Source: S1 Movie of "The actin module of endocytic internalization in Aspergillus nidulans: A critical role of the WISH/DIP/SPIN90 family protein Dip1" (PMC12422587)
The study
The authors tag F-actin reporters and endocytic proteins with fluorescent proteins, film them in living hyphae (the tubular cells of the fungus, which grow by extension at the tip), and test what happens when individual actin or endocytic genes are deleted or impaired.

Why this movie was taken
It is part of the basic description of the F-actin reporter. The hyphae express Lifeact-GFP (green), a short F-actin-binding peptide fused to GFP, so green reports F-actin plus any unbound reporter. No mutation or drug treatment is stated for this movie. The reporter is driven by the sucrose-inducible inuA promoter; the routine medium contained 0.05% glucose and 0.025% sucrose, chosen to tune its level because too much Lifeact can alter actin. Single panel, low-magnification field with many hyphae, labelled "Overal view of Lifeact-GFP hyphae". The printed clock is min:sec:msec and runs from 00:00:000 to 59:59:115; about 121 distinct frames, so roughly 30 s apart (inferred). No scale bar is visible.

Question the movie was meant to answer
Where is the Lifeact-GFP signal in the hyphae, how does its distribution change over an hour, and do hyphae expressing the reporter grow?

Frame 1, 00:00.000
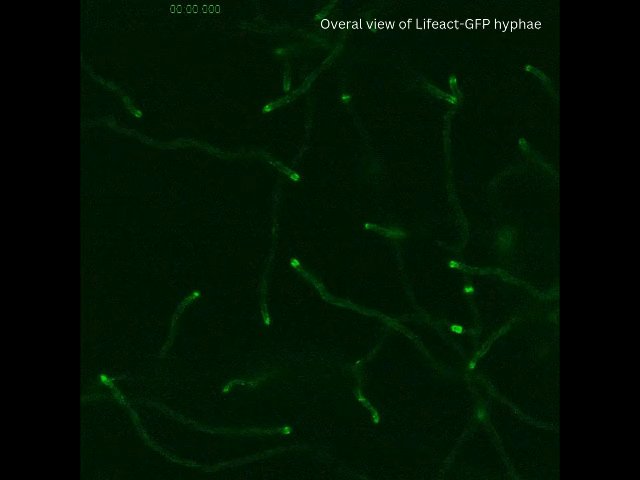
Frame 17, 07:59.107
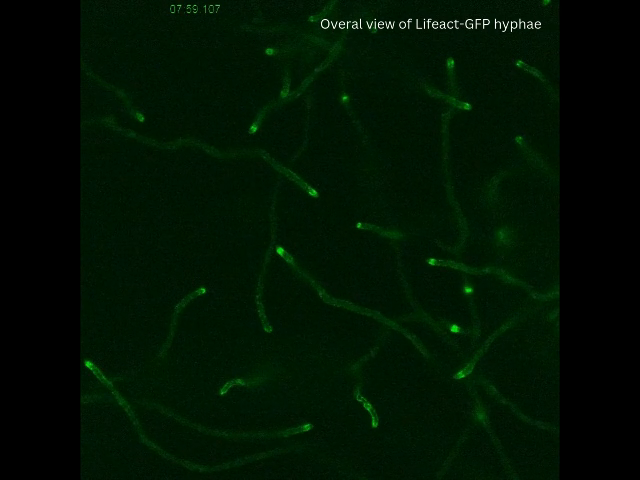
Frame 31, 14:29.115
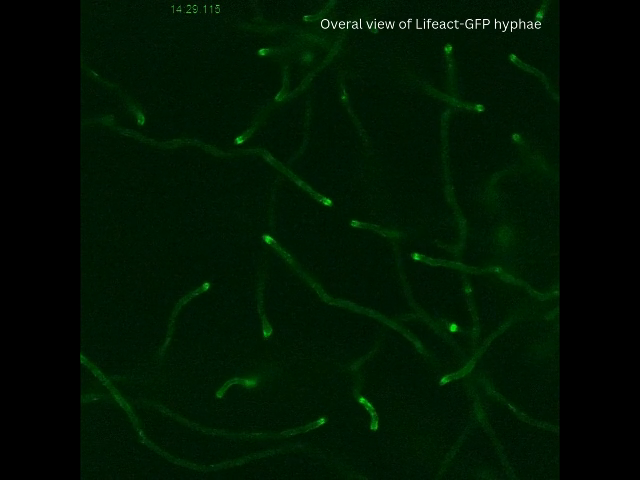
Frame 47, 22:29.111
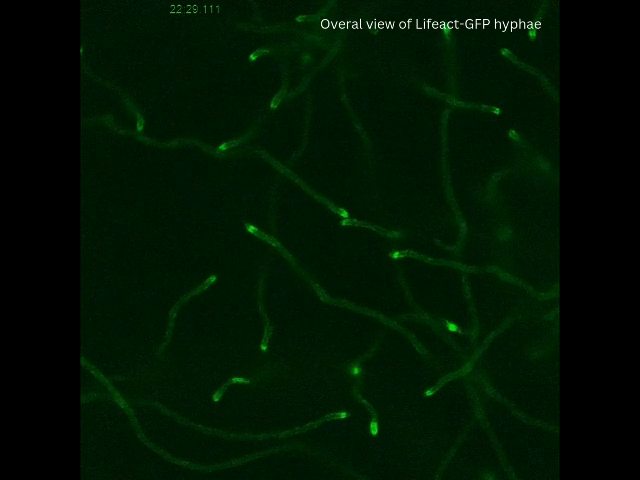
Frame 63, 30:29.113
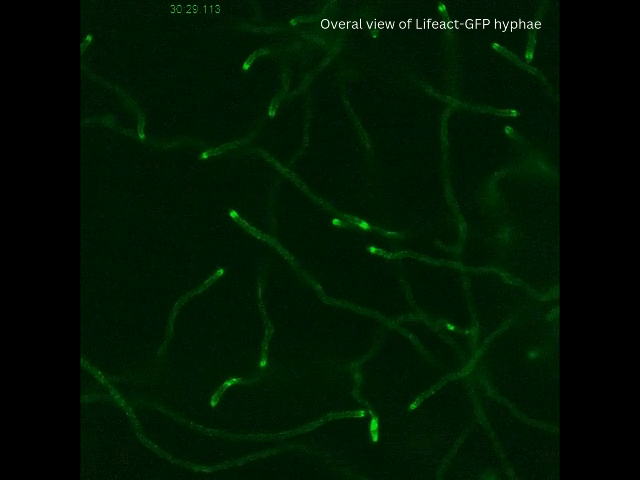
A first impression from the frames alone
A tip stalls, loses its cap and swells while another tip approaches and crosses its shaft. Seen: the downward hypha stops advancing from about 5 to 12 min, its cap becomes diffuse, then its end swells and repolarizes. In the same period the long central hypha's tip approaches and crosses its shaft roughly ten widths behind the stalled apex. A thin bright streak appears in the crossed shaft near the future crossing at about 5-6 min. Growth resumes around the time the crossing tip has passed. The summary says contact hardly disturbs polarity, but it considered the tips doing the crossing, not the hypha being crossed. Inference: mechanical indentation, calcium or another signal could disturb the distant apex. Against a simple touch trigger, the stall and streak seem to begin slightly before the outlines touch, and later crossings show no comparable stall.

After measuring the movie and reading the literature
A fungal tip stalls, bulges and turns
One of 23 tracked fungal tips stopped for about five minutes, lost its actin cap, bulged and regrew at an angle, but it stopped before a neighbouring hypha visibly reached its side, so the crossing is probably not the cause.

A growing hyphal tip keeps a cap of actin patches just behind its apex. In this field of Lifeact-GFP hyphae, 1 of 23 tracked tips temporarily lost that organisation, stalled fully, bulged and turned. The stall is real: speed falls from 2.5 px/min to zero by about 5 min, stays near zero until about 9 min and later returns to about 2. The share of signal in the last 10 px drops from 0.59 to 0.35 while the total over 50 px is unchanged, so actin seems to move back along the shaft rather than bleach. The end widens from about 4.5 to 9 px and regrows about 27 degrees off its old course.

Its cause was not tested, and one check went partly against me. I had counted 14 uneventful crossings; a leading-edge test showed this was wrong. Of 10 other crossings with speed data on both sides, none gives a full stall, but one tip (25) slows from 1.06 to 0.30 px/min and loses 41% of its peak after another tip crosses beside its apex. That dip starts and ends with a field-wide focus or brightness step, yet most other tips barely dim, so it cannot be dismissed. Smaller dips occur near four other crossings.

I still think that the crossing did not cause the first stall, mainly on timing. When the stall is complete the approaching tip is about 10 px short of the shaft's visible edge. It arrives at about 8.5-9.5 min, when recovery starts. Local dimming of the crossed shaft, as if pushed out of focus, comes later still. Tip 25 shows the opposite order, at close range, with no bulge or turn, so the two events do not support one mechanism. Without z data, hidden earlier contact remains possible.

The streak in the crossed shaft is not a contact mark: a similar one was there in the first two frames, and it resembles the authors' actin "worms".

The sequence of slowing, spreading, flattening, bulging and turning is the one published for A. nidulans tips pressed on elastic walls. An unseen obstacle is therefore my leading inference, ahead of an internal fluctuation; the flattened end was judged by eye. The source paper shows a drug-induced relative, actin repolarising after benomyl washout, but the passages and figures I read do not mention this event. What is left as new is a single example with an actin reporter. A z-stack census of crossings would settle whether crossed hyphae falter.

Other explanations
1. Touch on the shaft stalls the apex (about 7%). For: rough coincidence, contact probably deflects the shaft, and tip 25. Against: visible stall precedes contact by about 4 min; 0 of 10 full stalls elsewhere. An out-of-plane contact ahead of the visible outline cannot be excluded without z data.
2. Pre-contact diffusible signal or local depletion (about 10%). For: could act before touch. Against: it must act 91 px from the apex, and the approaching tip is unaffected.
Rivals 1 and 2 add up with part of 3 to the 20% not given to my reading; 3-5 are otherwise forms of an internal or technical cause.
3. Mitosis or septation pause (about 5%). For: no nuclear marker in S1. Against: S2 grows steadily through mitosis (1 hypha); no ring at the streak in the kymograph.
4. Focus loss, bleaching or drift (about 2%) for tip 20. Against: total signal conserved, neighbours steady, permanent bump. For tip 25 it is a serious rival.
5. Reporter or light damage (under 5%). Against: other tips keep growing.
Streak as contact-induced actin: unlikely; present at 0-0.5 min and worm-like.

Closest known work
PMC9882835 (opened at matching passages) is nearest. A. nidulans tips against PDMS obstacles: RAB11 vesicle domain spreads and decays, growth slows, tip flattens and bulges slightly, one domain re-forms in a new direction in 79%. Same: the sequence and species. Differs: vesicle marker rather than F-actin, deliberate obstacle, near-orthogonal turn rather than about 27 degrees. It also shows arrest, vesicle loss and restart after a turgor drop. Left as new: only one example seen with an F-actin reporter and no applied obstacle.
PMC8092280 (opened): microchannels; N. crassa tips stop, lose their tip marker and swell; A. nidulans passes.
PMC4860496 (opened): A. nidulans actin cables; growth stops if actin is disturbed.
PMC4371639 (abstract only): C. albicans contact response at the apex.
PMC4011870 (abstract only): septal actin tangle.
Seven searches found no report of an apex responding to its shaft being crossed.

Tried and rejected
The peak tracker flagged tip 25 at 16.5-20.5 min; its leading edge advanced steadily, so that was peak hopping. The automatic crossing list missed tip 22 crossing hypha 25, which a leading-edge kymograph later exposed; my first count of 14 uneventful crossings was wrong and is withdrawn. The 12% chance-coincidence figure used that incomplete list and a window chosen after the fact, so I no longer lean on it. The first streak counter missed the known streak; the second found it but also counted moving shafts and noise, so no streak rate is claimed. The first S2 tip trace failed and was redone. Gap values after 5.5 min latch onto the crossing tip, so contact time rests on kymograph and zoomed frames. The stall detector would miss stalls under about 2.5 min, and missed tip 25's partial slowing; the leading-edge test recovers tip 20's stall (-0.18 px/min).

